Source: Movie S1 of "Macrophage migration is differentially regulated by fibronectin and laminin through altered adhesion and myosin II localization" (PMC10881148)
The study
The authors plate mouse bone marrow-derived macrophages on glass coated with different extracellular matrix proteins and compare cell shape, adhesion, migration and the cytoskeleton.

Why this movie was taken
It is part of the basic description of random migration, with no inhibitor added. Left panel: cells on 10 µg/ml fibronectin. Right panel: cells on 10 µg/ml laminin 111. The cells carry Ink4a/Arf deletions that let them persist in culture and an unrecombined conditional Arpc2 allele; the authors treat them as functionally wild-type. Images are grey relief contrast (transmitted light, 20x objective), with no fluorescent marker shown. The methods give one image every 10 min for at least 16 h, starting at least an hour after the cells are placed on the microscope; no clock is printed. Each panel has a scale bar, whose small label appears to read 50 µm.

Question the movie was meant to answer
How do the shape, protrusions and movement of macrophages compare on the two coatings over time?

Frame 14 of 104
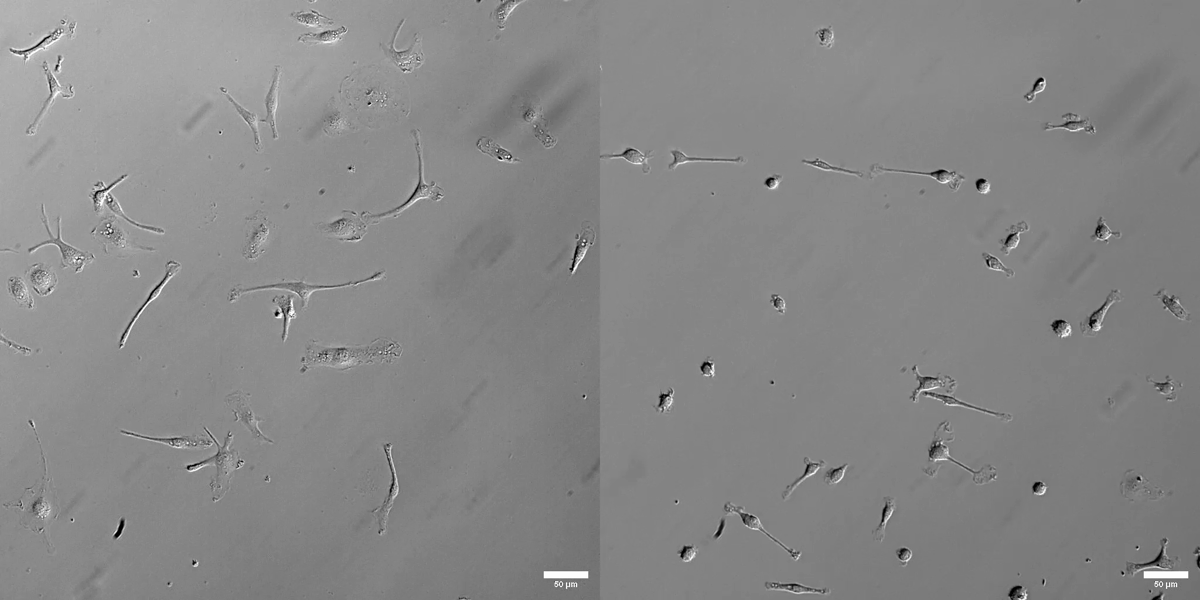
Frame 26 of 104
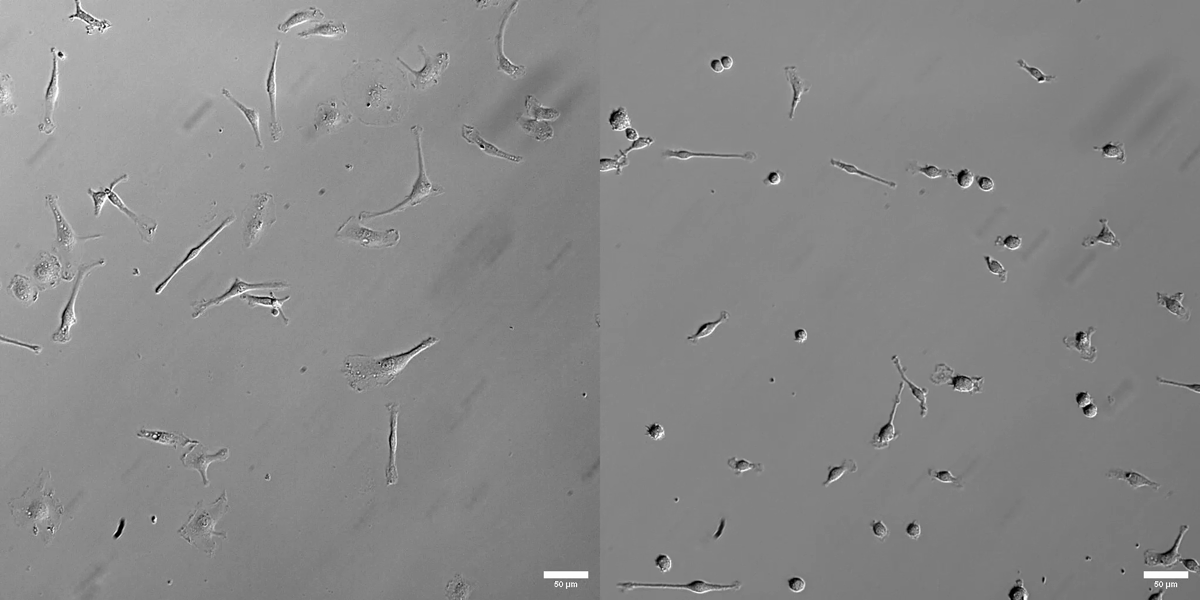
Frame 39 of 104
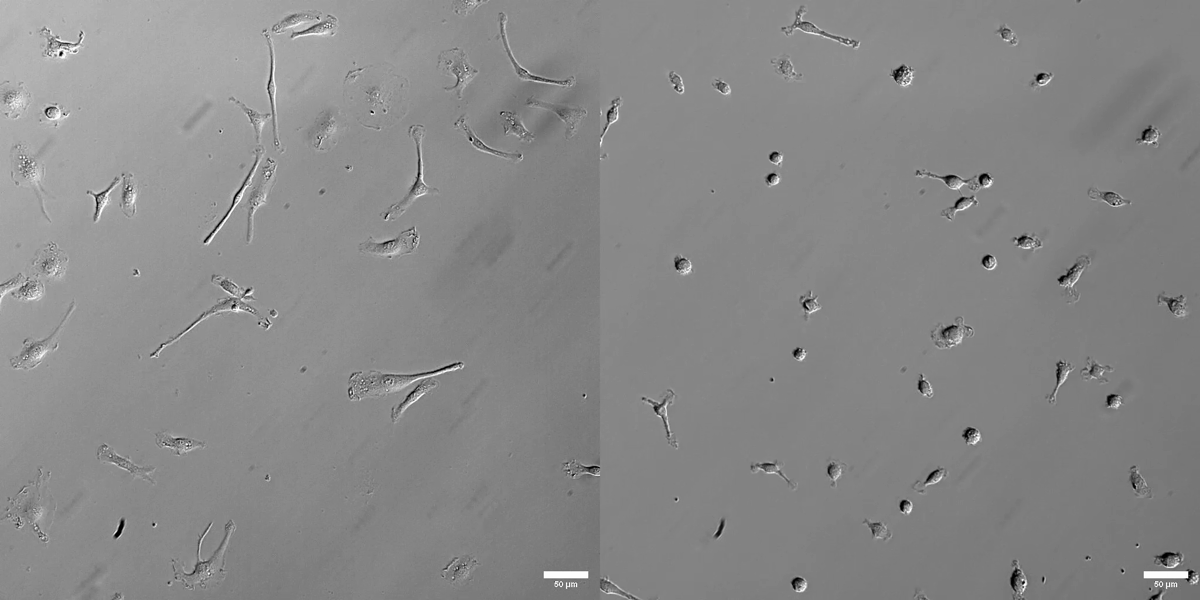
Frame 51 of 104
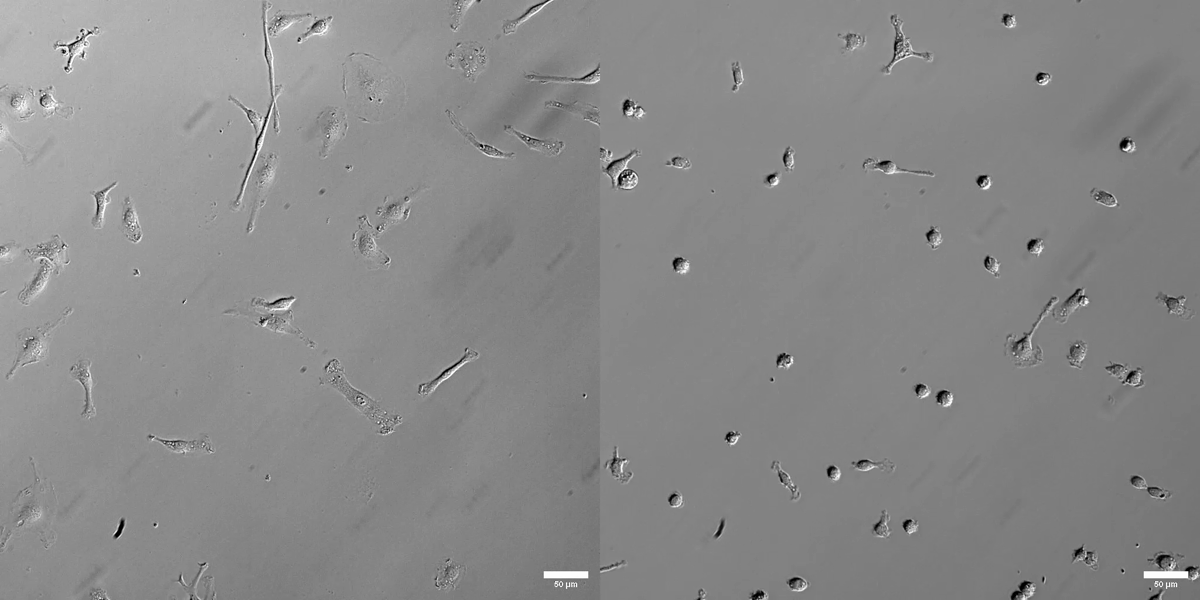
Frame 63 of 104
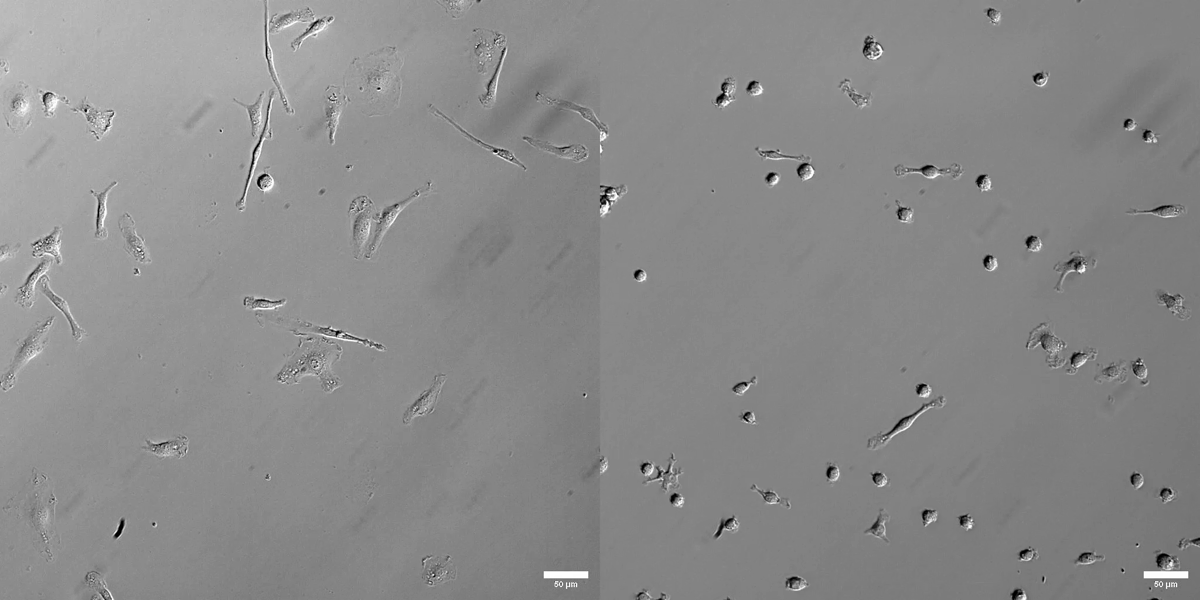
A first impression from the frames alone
A spread laminin cell ruffles in place for about 14 hours without balling up, then rounds and divides. Seen: in nearly every sampled frame from 6 to 89 a small spread cell with changing fans stays at almost the same spot. A large sphere is there in frame 92 and a pair in frame 95, and the pair is still compact in frame 104. Inference: laminin can support a long-lived adherent, unpolarised, protrusive state, which is the opposite of the extend-and-collapse cycle stressed in the notes. Sustained protrusion without net traction, or a local sticky patch, could explain it.

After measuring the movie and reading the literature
One laminin macrophage stays put, then divides
On a laminin coating where most macrophages keep stretching, balling up and moving, one cell stayed within a few micrometres of one spot for about 13 hours while its edges kept changing, then rounded up, divided and left two still-rounded daughters.

The observation stands for one cell in one movie; its cause and its generality do not. The tests that would establish a special adhesive state (labelled adhesions, traction, an image of the laminin coat) cannot be run on this file, and the test for laminin specificity came out against it.

Most macrophages on 10 ug/ml laminin 111 stretch, ball up and relaunch. One cell near the right edge does not. I viewed it in every frame. It begins with a long arm, becomes compact by about frames 4-8 with changing fans at two opposite ends, and stays so to frame 89. It rounds in frame 90, is a sphere in 91-93, cleaves in 94, and its daughters still have round bodies at the end. No other cell takes the site and no ball phase is hidden between the first reader's samples.

From frame 6 to 89 its centre stayed within 5.7 um of the median position in 95% of images and ended 3.6 um from its start. Circularity changed by 0.043 per frame, against a median of 0.106 in 86 laminin tracks, never by the 0.4 used in the paper for a slingshot. Seven duplicated frames make the duration about 13.0 h, not 14. Two measurements temper this: edge change (319 px per frame) is low for a spread cell and close to some balled ones, and a stationary teardrop cell in the same panel is almost as fixed (2.8 versus 2.2 um).

The interpretation is partly supported. A laminin macrophage can remain spread and active in place. But this need not be the opposite of the paper's account: the cell sits at the low edge of the panel's range, and spread cells that stay put for many hours also occur on low laminin and on fibronectin. Ordinary heterogeneity explains this best, perhaps with a stickier patch of coating. A second slow spread cell also divided in place, but two cells do not establish a cell-cycle pause, and a mobile cell seems to divide too. Low contractility is an untested lead, since blebbistatin on laminin is reported to suppress shape change.

The paper shows this cell unmarked in Fig 3A and plots per-cell scatter in Fig 3B without describing the behaviour. Its track filter may have removed such cells, depending on unstated units. The nearest opened work describes stationary attached CHO cells; what remains is one clean macrophage example carried through to division.

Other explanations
1. Local sticky patch or coating gap, about 0.2; may combine with the above. For: position held to a few um and daughters remain. Against: no visible defect. Test needed, an image of the laminin coat, cannot be run on this file.
2. Cell-cycle linked pause, about 0.07. For: this cell and one other slow spread cell (x541,y484; rounds 43-44, divides 45), 2 cells. Against: 13 h is longer than G2 (established knowledge), and a mobile cell balled by frame 13 near x455,y315 seems to yield a pair (not tracked frame by frame). A full division census was not done.
3. Low myosin output, about 0.1. For: the paper reports that blebbistatin on laminin suppresses shape change, slingshots and speed; S3 gave 14/38 parked candidates (unverified by eye). Against: it rounds and cleaves normally. Myosin not imaged here.
4. Damaged or particle-laden cell, under 0.05: bright granule and side knob in some frames, but it divides.
5. Several cells passing through, or hidden balls: excluded. Drift: a debris patch in the laminin panel shifted 0 px at frames 21, 51 and 104; the frame 81 value (6.5, -7.6 px) is an outlier, read as a patch mismatch. Duplicated frames only shorten the time.

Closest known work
Nearest opened: PMC10014943, CHO-K1 cells are either active or inactive, the inactive staying attached and nearly stationary. Same: an attached stationary subpopulation. Different: cell type; membrane nearly quiet there, still changing here. Left as new: one macrophage on laminin, followed through to division.
PMC10881148 (source, opened): same movie; population means and scatter, not this behaviour.
PMC10110959 (opened): dendritic cells switch among slow-diffusive, slow-persistent and fast-persistent modes; different cell and time scale.
PMC3914813 (opened): model of transient lamellipodia, stated to form spontaneously also in resting cells.
PMC10104879 (abstract only): reduced matrix adhesion and rounding at mitosis.
PMC3391238 (abstract only): alpha6beta1 on laminin gives faster migration in CHO.B2 cells, the opposite average trend.

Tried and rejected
Different-cell and hidden-ball readings rejected by viewing all frames. Laminin specificity rejected: parked spread candidates also on fibronectin. Pre-division pause as a rule not supported: two slow mothers only; 19 sphere candidates were not verified, so no division statistics. The first all-movie census returned nothing and was rerun in parts. Some hits are not single parked cells, e.g. the third S2 fibronectin example shows changing objects. Thresholds and optics differ between movies and the S4 pixel size was assumed, so hit fractions are not compared. Not possible here: coat imaging, F-actin, paxillin, podosome or traction measurements.

